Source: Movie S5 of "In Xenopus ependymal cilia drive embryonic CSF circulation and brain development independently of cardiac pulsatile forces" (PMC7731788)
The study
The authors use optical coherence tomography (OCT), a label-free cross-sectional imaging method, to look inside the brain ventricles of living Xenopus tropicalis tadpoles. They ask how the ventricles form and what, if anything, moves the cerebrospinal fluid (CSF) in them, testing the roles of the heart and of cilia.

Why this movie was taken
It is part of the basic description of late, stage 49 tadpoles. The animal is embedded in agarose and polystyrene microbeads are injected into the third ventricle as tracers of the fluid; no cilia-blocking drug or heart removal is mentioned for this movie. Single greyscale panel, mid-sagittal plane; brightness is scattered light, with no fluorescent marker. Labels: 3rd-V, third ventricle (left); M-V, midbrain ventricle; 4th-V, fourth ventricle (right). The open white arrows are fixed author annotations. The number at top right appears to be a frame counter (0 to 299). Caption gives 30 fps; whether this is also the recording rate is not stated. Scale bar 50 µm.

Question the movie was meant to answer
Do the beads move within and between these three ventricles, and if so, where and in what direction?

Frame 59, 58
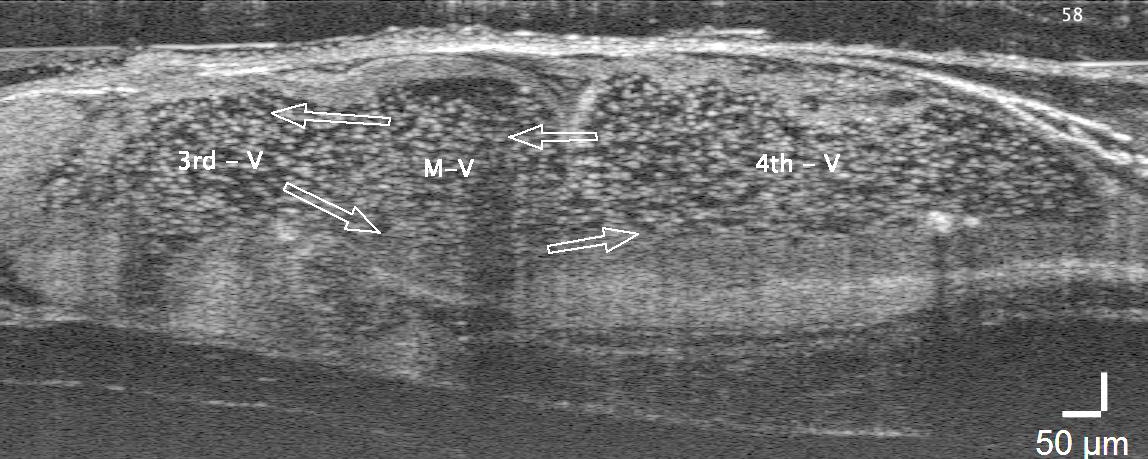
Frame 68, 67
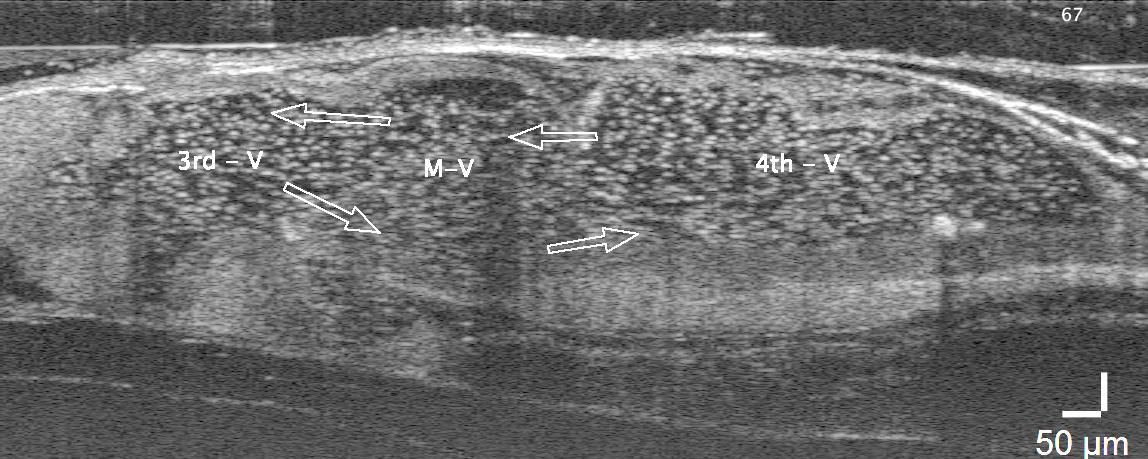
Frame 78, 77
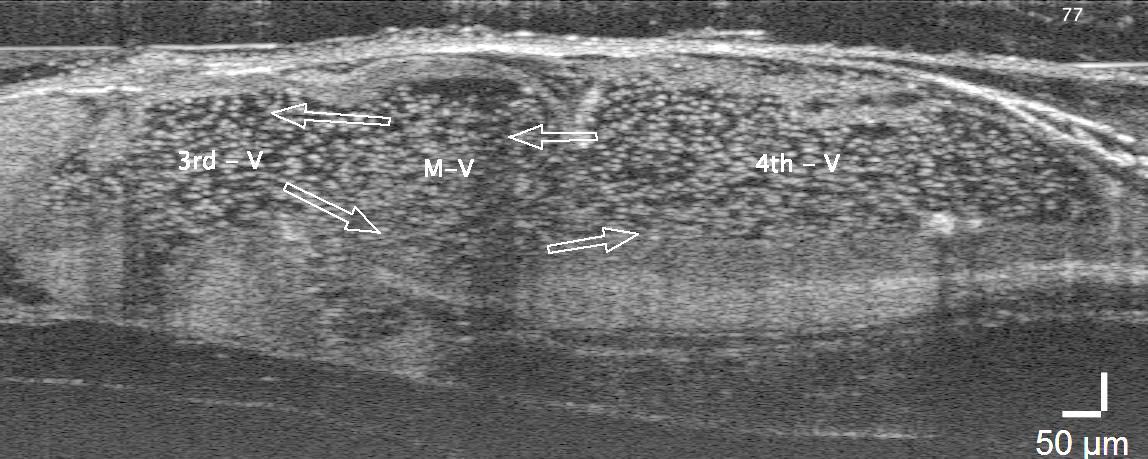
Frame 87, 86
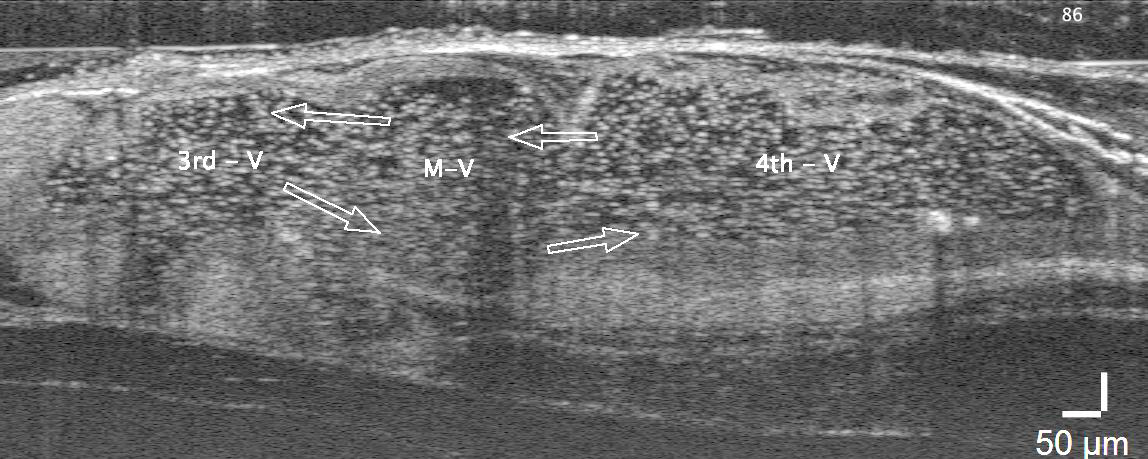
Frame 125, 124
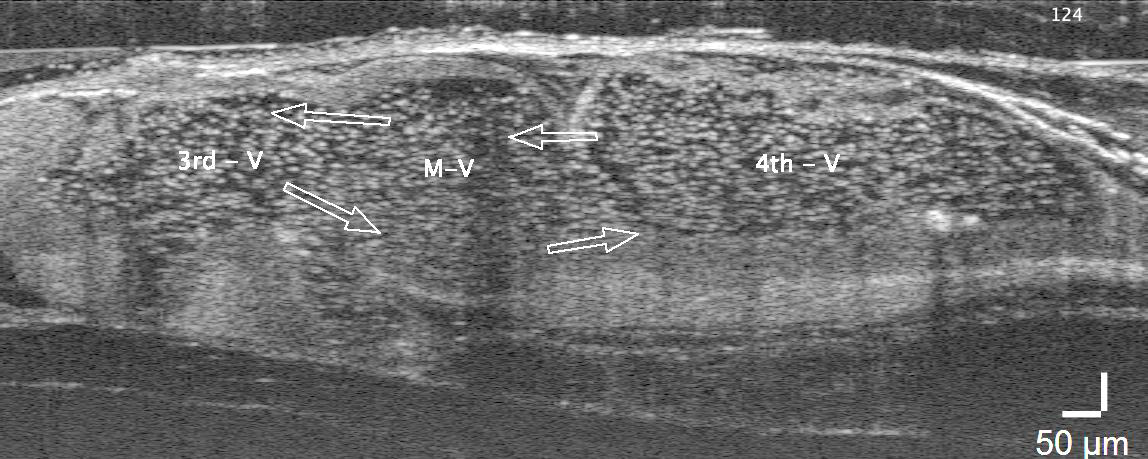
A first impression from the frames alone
The roof stream stalls and then surges for one to three frames, too sharply for rigid brain translation. In both slides the tissue-corrected roof stream slows strongly. It then exceeds twice its usual speed at clocks 70-71, and reaches about twice at 202, just after peak displacement. The tissue itself recoils by less than about 1 µm per frame on average, and the hindbrain floor stream stays tailward. At this scale fluid inertia should be negligible, so a surge relative to the wall implies a local volume change. The third ventricle or a forebrain recess may be squeezed and then refill. The first surge coincides with an expected pulse beat at 71. The second comes about three frames after the expected beat at 199, so recoil rather than the pulse is the better trigger.

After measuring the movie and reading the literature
Brief head movements push fluid between frog ventricles
In one embedded tadpole, both times its head slid back by about 12 micrometres, the fluid in the passage between midbrain and third ventricles slowed and then, as the slide peaked and began to reverse, pulsed toward the front for about two frames.

The tadpole's head slides tailward by about 12 µm twice, each time over roughly fifteen frames, and relaxes. I asked whether the ventricular fluid simply rides along.

First, what went against the proposed cause: the third ventricle did not visibly change height around either surge, and its length changed inconsistently. The test that would settle it, flow and volume in several planes at once, cannot be made from this movie.

The observation itself stands, in 2 of 2 slides of one animal. With tissue motion removed and the printed arrows masked, the roof stream from midbrain to third ventricle normally runs headward at 3.3 px per frame. It slows during each slide, less clearly in the second and never to a full stop, then reaches 6 to 8 px per frame for two frames. Two-frame means are -7.0 and -6.9; none of 210 quiet pairs passes -5.4. Synthetic slides applied to quiet frames produced no surge.

Averaged over the depth of the passage, the flow shifts headward by 2.1 px per frame in both events; none of 193 quiet pairs comes close. A small opposite excess comes just before. Most of the pulse is in the upper stream. The opposing lower stream shifts the same way, but only at the edge of its quiet range, and the low midbrain stream does not change. The fourth-ventricle floor stream remains tailward. A net push fits this better than faster cilia or a plane slipping into the jets, but the second of these stays open.

The brain does deform: fourth-ventricle height falls by about 1.1 px in both slides, though gradually and from well before the surge, and the front wall bends. Stage 49 cavities are narrow from side to side in places, so a sideways squeeze could be hidden. Displaced and returning fluid is therefore my preferred explanation, but the cavity involved and the muscle or other trigger are untested. Fluid balance closes in the first slide and not in the second.

The quiet roof stream also has an 18-frame rhythm with beats predicted at 71 and 199. Removing it leaves both surges outside quiet variation.

Five other movies contain no such slide. The paper does not mention the effect; its figure for this movie shows steady two-way flow, and its discussion says body movement made no detectable change in Xenopus, citing a movie in which the head barely moves. In zebrafish, contractions are known to cause CSF transients with a counter-flow. This is a probable frog case of that kind.

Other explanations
1. Registration, overlay or bead mismatching: about 3%.
2. The imaging plane shifts sideways into a differently moving layer: about 15%. Sampling the jets' core should speed both streams in their own directions; the lower stream instead shifted headward, but only marginally beyond quiet variation. Tissue correlation falls from 0.97 to about 0.94. Needs simultaneous sections; cannot be run.
3. Heartbeat alone: about 5%. The roof stream has an 18.35-frame rhythm (R2 0.34, shuffled maximum 0.11), predicted beats 71 and 199, but the fitted minimum is -4.3. After subtraction the two-frame residuals are -2.72 and -3.00; quiet extreme -1.18. A beat may add to surge 1.
4. Ciliary speed-up: about 3%; it should increase recirculation rather than net flow (inference).
5. Squeezing of the fourth ventricle or lateral cavities rather than third-ventricle refilling: a variant of the best explanation, not separable in one plane.

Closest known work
PMC6989091 (Thouvenin et al., zebrafish central canal; opened, passages): body twitches in agar-held embryos cause rapid CSF displacement, then slower counter-flow, proposed to come from ventricular volume change. Same: movement-linked bulk transient with reversal. Differs and left as new: frog, between brain ventricles, with the fast phase at peak/recoil. It cites Olstad et al. for massive transient flow in zebrafish ventricles on muscle contraction; that paper was not found or opened and is known only through checks. PMC3350447 (X. laevis bead flow; opened, passages): same two-way aqueduct flow in anaesthetised larvae; no movement surge in the passages read. PMC4915066: abstract opening only.

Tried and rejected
Static-overlay and registration artefact; bead aliasing; heartbeat alone; duplicated frames (none); matching slides in five movies (none). In-plane third-ventricle squeeze: looked for and not found. Patches containing arrows or repeated beads failed and were dropped. The single-frame ventral stream was too noisy (SD 3.4 px), so two-frame sums were used. A full ventricle outline per frame was not segmented; wall patches were tracked instead.

